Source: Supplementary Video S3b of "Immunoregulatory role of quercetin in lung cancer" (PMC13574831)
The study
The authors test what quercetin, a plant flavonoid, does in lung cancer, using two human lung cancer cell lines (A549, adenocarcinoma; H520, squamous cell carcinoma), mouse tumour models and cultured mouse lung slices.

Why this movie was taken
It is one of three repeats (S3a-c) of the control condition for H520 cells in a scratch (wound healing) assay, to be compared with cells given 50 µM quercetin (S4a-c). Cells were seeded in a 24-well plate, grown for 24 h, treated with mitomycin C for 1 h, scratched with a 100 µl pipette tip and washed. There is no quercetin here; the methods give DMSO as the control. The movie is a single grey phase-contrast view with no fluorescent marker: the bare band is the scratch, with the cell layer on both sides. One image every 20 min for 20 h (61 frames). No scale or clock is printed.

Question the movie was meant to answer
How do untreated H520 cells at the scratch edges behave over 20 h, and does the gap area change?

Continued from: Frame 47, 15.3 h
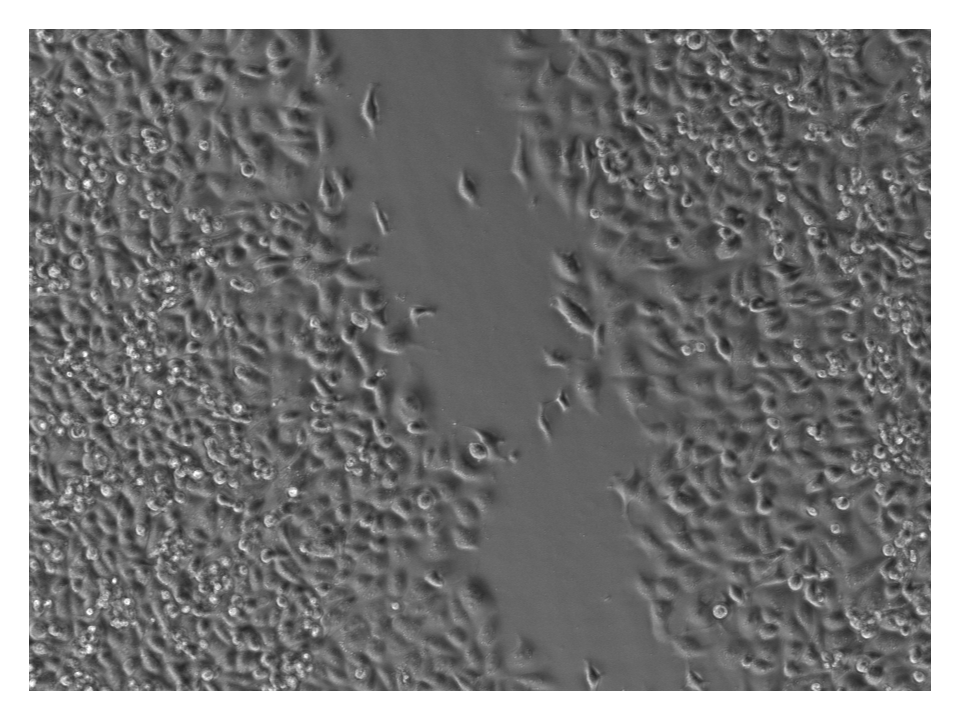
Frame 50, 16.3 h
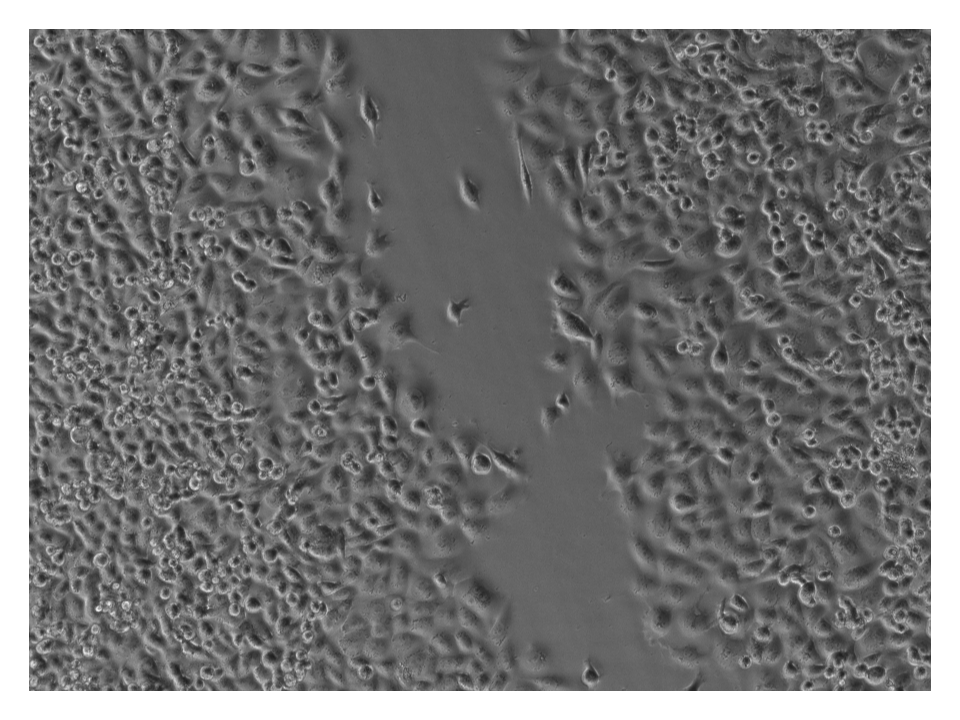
The H520 cells narrow the gap somewhat more slowly this hour. The clearest crossing is by a single cell: a freed cell beside the left border turns from crawling down the gap to crawling straight across it, covering at least its own length. It rounds up around 15.7 h, then puts out several processes while still moving outward, so a multipolar shape need not stall travel as I suggested at 10.7 h. Net traction probably still favours one side.

Lower on the left, the outreaching cell stretches into a spindle by 16.0 h, beside its bright round neighbour, and slides past the tiny motionless body without joining it. The advance of this tip is therefore one cell's own elongation, not a junction with a cell lying ahead.

The right border gains little at its middle. Higher up, an edge cell thins and stretches along the gap, while the upper lone cells barely travel. Behind the lower right border, one round cell becomes wider and two-lobed; division escaping mitomycin C, blebbing or overlap could explain it. Sharper cell outlines at 16.3 h reflect focus, not more rounding.

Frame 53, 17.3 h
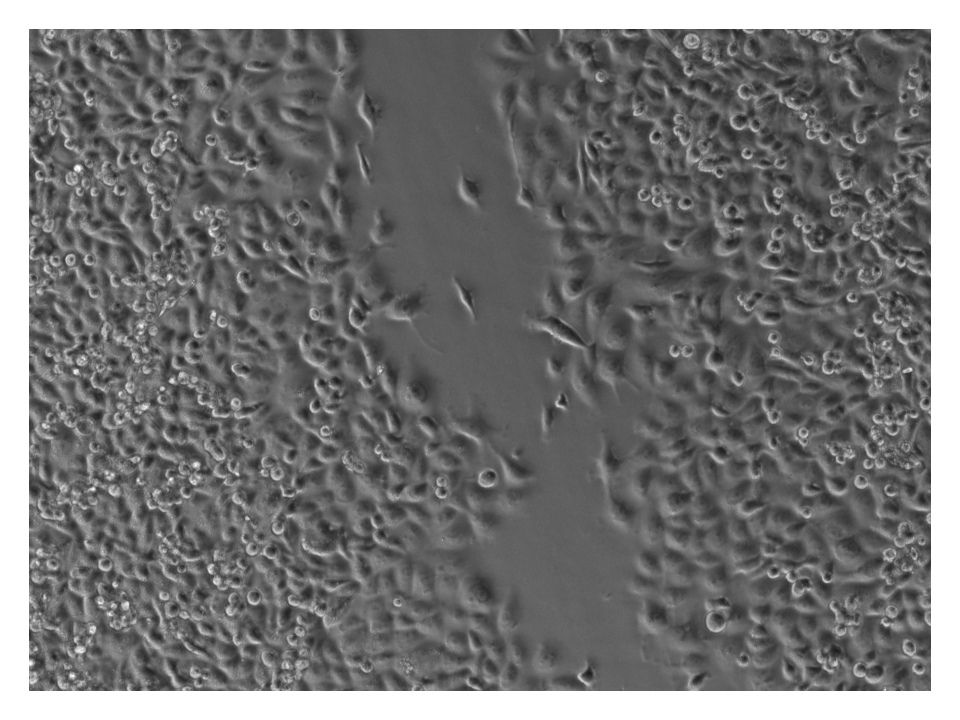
The H520 cells narrow the gap at their usual pace this hour, about 4% of the starting area, although the single cells in it mostly move along it. The borders therefore do most of the closing. The freed cell that had been crossing loses that course: it becomes compact by 16.7 h, then elongates along the gap by 17.0 h and barely advances. Its outward bias was short-lived, probably because a new Rac-driven front formed elsewhere. Another freed cell crawls up the left border and slightly back toward it.

The clearest outward polarisation is on the right border, where an oblique edge cell lengthens into the space by 17.0 h and holds that reach. Opposite, a broad edge cell shifts up the border while its long process stays extended, probably a rear still gripping the plastic. Lower on the left, the outreaching spindle cell broadens and gains slightly, with its neighbour still round.

Behind the lower right border, the two-lobed cell is now one large round cell touching a smaller dark neighbour, so no division is completed. It has been round for about 3 h, which suits a cell held in mitosis or starting to die; this view cannot tell which.

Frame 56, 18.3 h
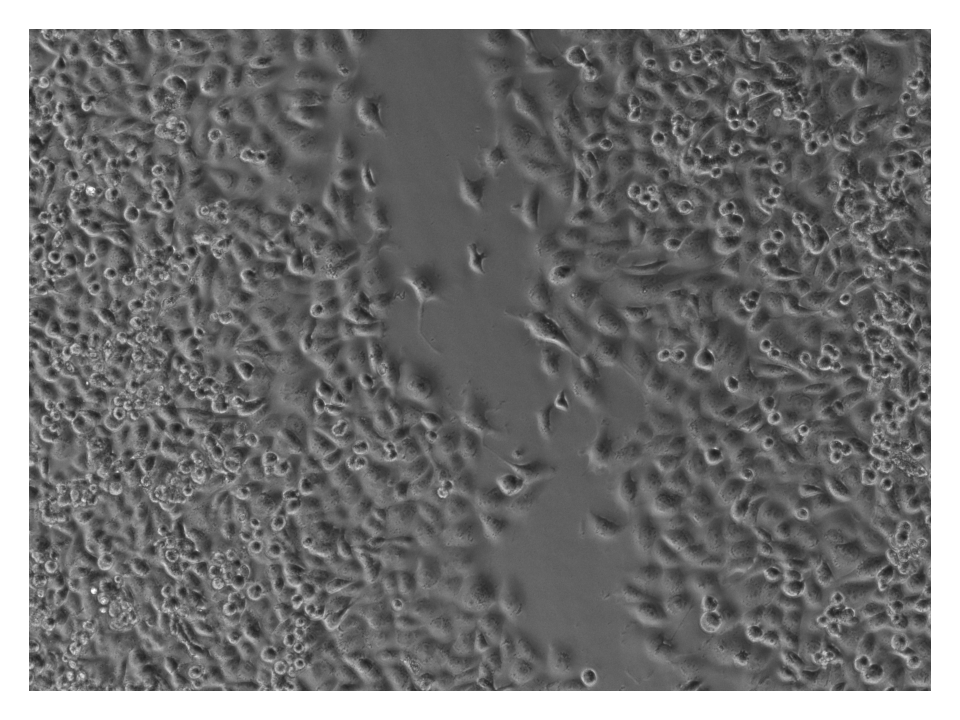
The H520 cells narrow the gap again, most clearly in its lower half, where both borders send cells outward. On the left, a bright round cell moves outward beside the outreaching spindle cell and loses its smooth round outline by 18.0 h, so it is alive and probably re-spreading as its grip improves. The spindle cell also gains slightly. Opposite, an edge cell broadens, while one below separates into the gap by 18.0 h. Higher on the right, an edge cell moves outward as a neighbouring spindle cell withdraws its trailing end, and by 18.3 h bare plastic lies behind the mover. Escapes from weak cohesion thus continue even this late.

The oblique edge cell now advances with its reach, its body following while its rear stays stretched toward the sheet. This is more than extension and fits myosin-driven pulling behind a stable front. The freed central cell reverses up the gap by 17.7 h and keeps going, covering more than its own length by 18.3 h while repeatedly changing shape. Its motility is strong and its heading along the gap persists for an hour, yet none of this closes the wound.

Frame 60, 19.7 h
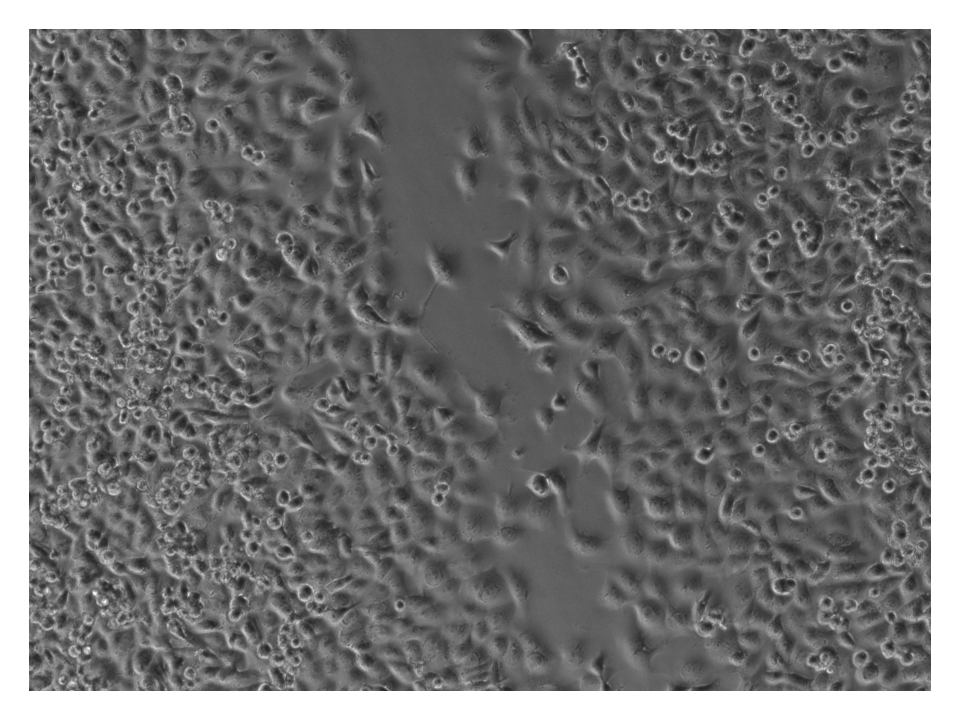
The H520 cells narrow the gap further, most strongly in its lower half, where cells from opposite borders almost bridge it. The outreaching left cell stretches across by 18.7 h, then turns down the gap and by 19.7 h sends a long process to the freed right-border cell, enclosing bare plastic. Whether they adhere or only touch is unclear. The bright round cell beside it stays rounded, so my view that it was re-spreading looks premature.

The oblique right-border cell withdraws its stretched rear by 18.7 h and advances slightly, completing a protrude-pull-release cycle. On the left, the cell with the long process moves up and outward; the process becomes straight by 19.7 h, probably under myosin tension as its far end grips near the edge. The central lone cell moves to the right border, mainly after 19.0 h.

One lone cell low in the gap, round at 18.0 to 18.3 h, becomes a two-lobed body at 18.7 h and by 19.7 h is two flattening bodies joined by a narrow bridge. This is probably a division that escaped mitomycin C. Behind the lower right border, the long-rounded cell breaks into lobes at 19.3 h, either late division or death.

The upper gap remains clearly open, so closure is substantial but incomplete, and too few cells divide to explain it.

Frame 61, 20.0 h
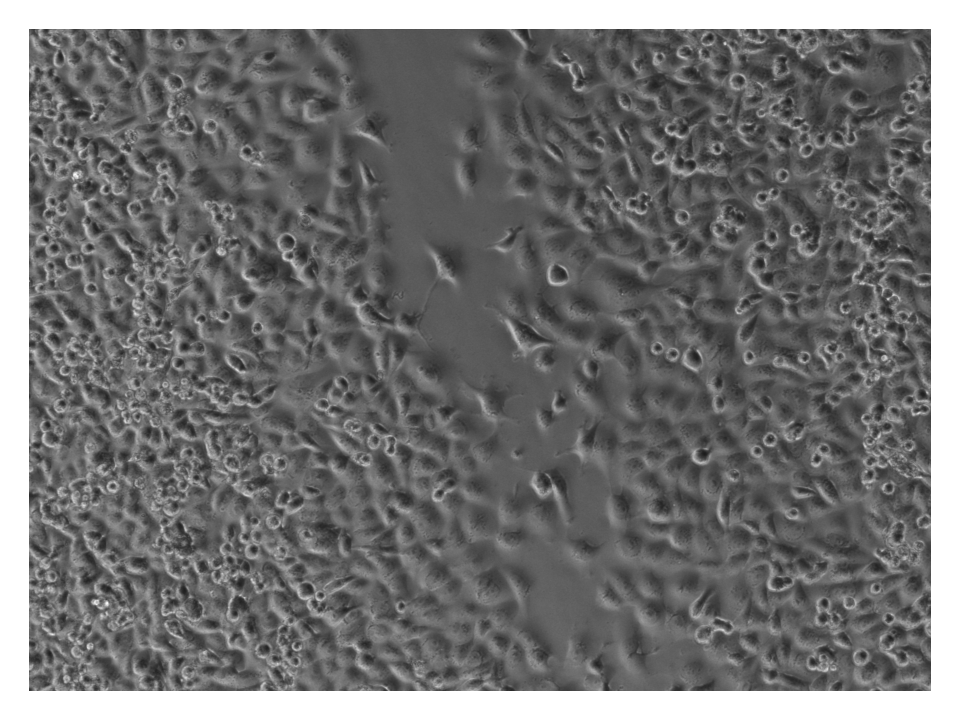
The H520 cells end the 20 h with the gap much narrower but still open, holding roughly 15% of its starting area, and their near-bridge across its lower half weakens in the last 20 min. The left cell's long process keeps lengthening, but the freed right-border cell draws its margin back and shifts down the gap, so at most a thin strand still links them. Their broad contact was therefore brief: either no strong cadherin junction formed, or myosin-driven retraction of the right-border cell overcame it. The bright cell beside the left cell still has not re-spread.

Just above, a left-border cell pushes a thin, curved front into the narrowed space, consistent with a Rac-driven lamellipodium, so the edge is still active. The oblique right-border cell and the cell with the straight process reshape slightly but barely travel.

This control therefore answers the question: untreated H520 cells reduce the gap area without closing it. The upper gap remains widest. The steady loss of area up to the end suggests that time, more than failing motility, leaves the wound open; unstable direction and short-lived contacts probably slow closure.

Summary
Scratching leaves H520 cells facing open plastic, and they respond by spreading, crawling and filling in behind one another. The rounded, crowded cells at 0 h flatten and elongate at the edges by 2 h, probably through integrin grip and actin assembly, which are not imaged here. True migration is clear by 4.3 h. From 6 h, edge cells spread broad fronts, but leaders often lose them or turn along the gap within an hour or two. Between 10 and 12 h, several cells break away from the borders. From 12 to 15.3 h, the sheets catch up with some of them, and neighbours on the right border advance together; one freed cell touches the left edge again for about an hour and then leaves a second time. Late on, an oblique edge cell completes a protrude-pull-release cycle (17.0 to 18.7 h), while opposite borders nearly bridge by 19.7 h and largely part by 20 h. Beneath this variable behaviour, the bare area falls almost linearly, by about 4% of its starting value per hour. One lone cell in the gap probably divides (round at 18.3 h, two bodies by 19.7 h) despite mitomycin C; division is too rare to explain the closure, though others in the crowded layer could be missed.

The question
Untreated H520 cells actively move into the gap, and its area clearly falls without closing. About 69% of the bare area remains at 7.7 h, half at 12 h, 43% at 13.3 h, 30% at 16.3 h and roughly 15% (14 to 20%, depending on threshold) at 20 h. The frames at 0, 12 and 20 h show this best; at 20 h the lower half is nearly bridged and the upper gap stays open. The movie answers its own question clearly for this field, although there is no scale. It answers the mechanism only partly, because spreading, crawling and pushing by neighbours overlap. Measured in a similar way, the other two controls (S3a, S3c) end with about 10% and 2% of their gap, so this field is typical or slightly slow. The three quercetin movies (S4a-c) keep about 65%, 68% and 44%, so the cells in this control close far more than treated ones.

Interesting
1. Many cells near the advancing edges look broader and flatter by 16.3 to 20 h than those deeper in the layer. Spreading may therefore cover much of the gap, helped by lower density or mitomycin C-induced enlargement. Confidence is moderate; focus affects outlines. Nuclear and membrane labels, with and without mitomycin C, would separate area gain from migration.

2. Lone and edge cells often crawl or align along the gap, yet closure stays steady. Tracks left by the pipette tip, or the border itself, may guide them, while the borders do most of the closing. Confidence is high for the pattern, low for the cause. A barrier-insert gap without scratching, with tracked cell directions, would test this.

3. Cells escape, borders catch up, contacts last about an hour, and the late bridge weakens. This may reflect weak cadherin junctions or a partial epithelial-mesenchymal state. Confidence is moderate for loose cohesion, low for its molecular cause. Live E-cadherin imaging, vimentin staining and E-cadherin blocking or overexpression would test whether junctions set escape frequency and closure.

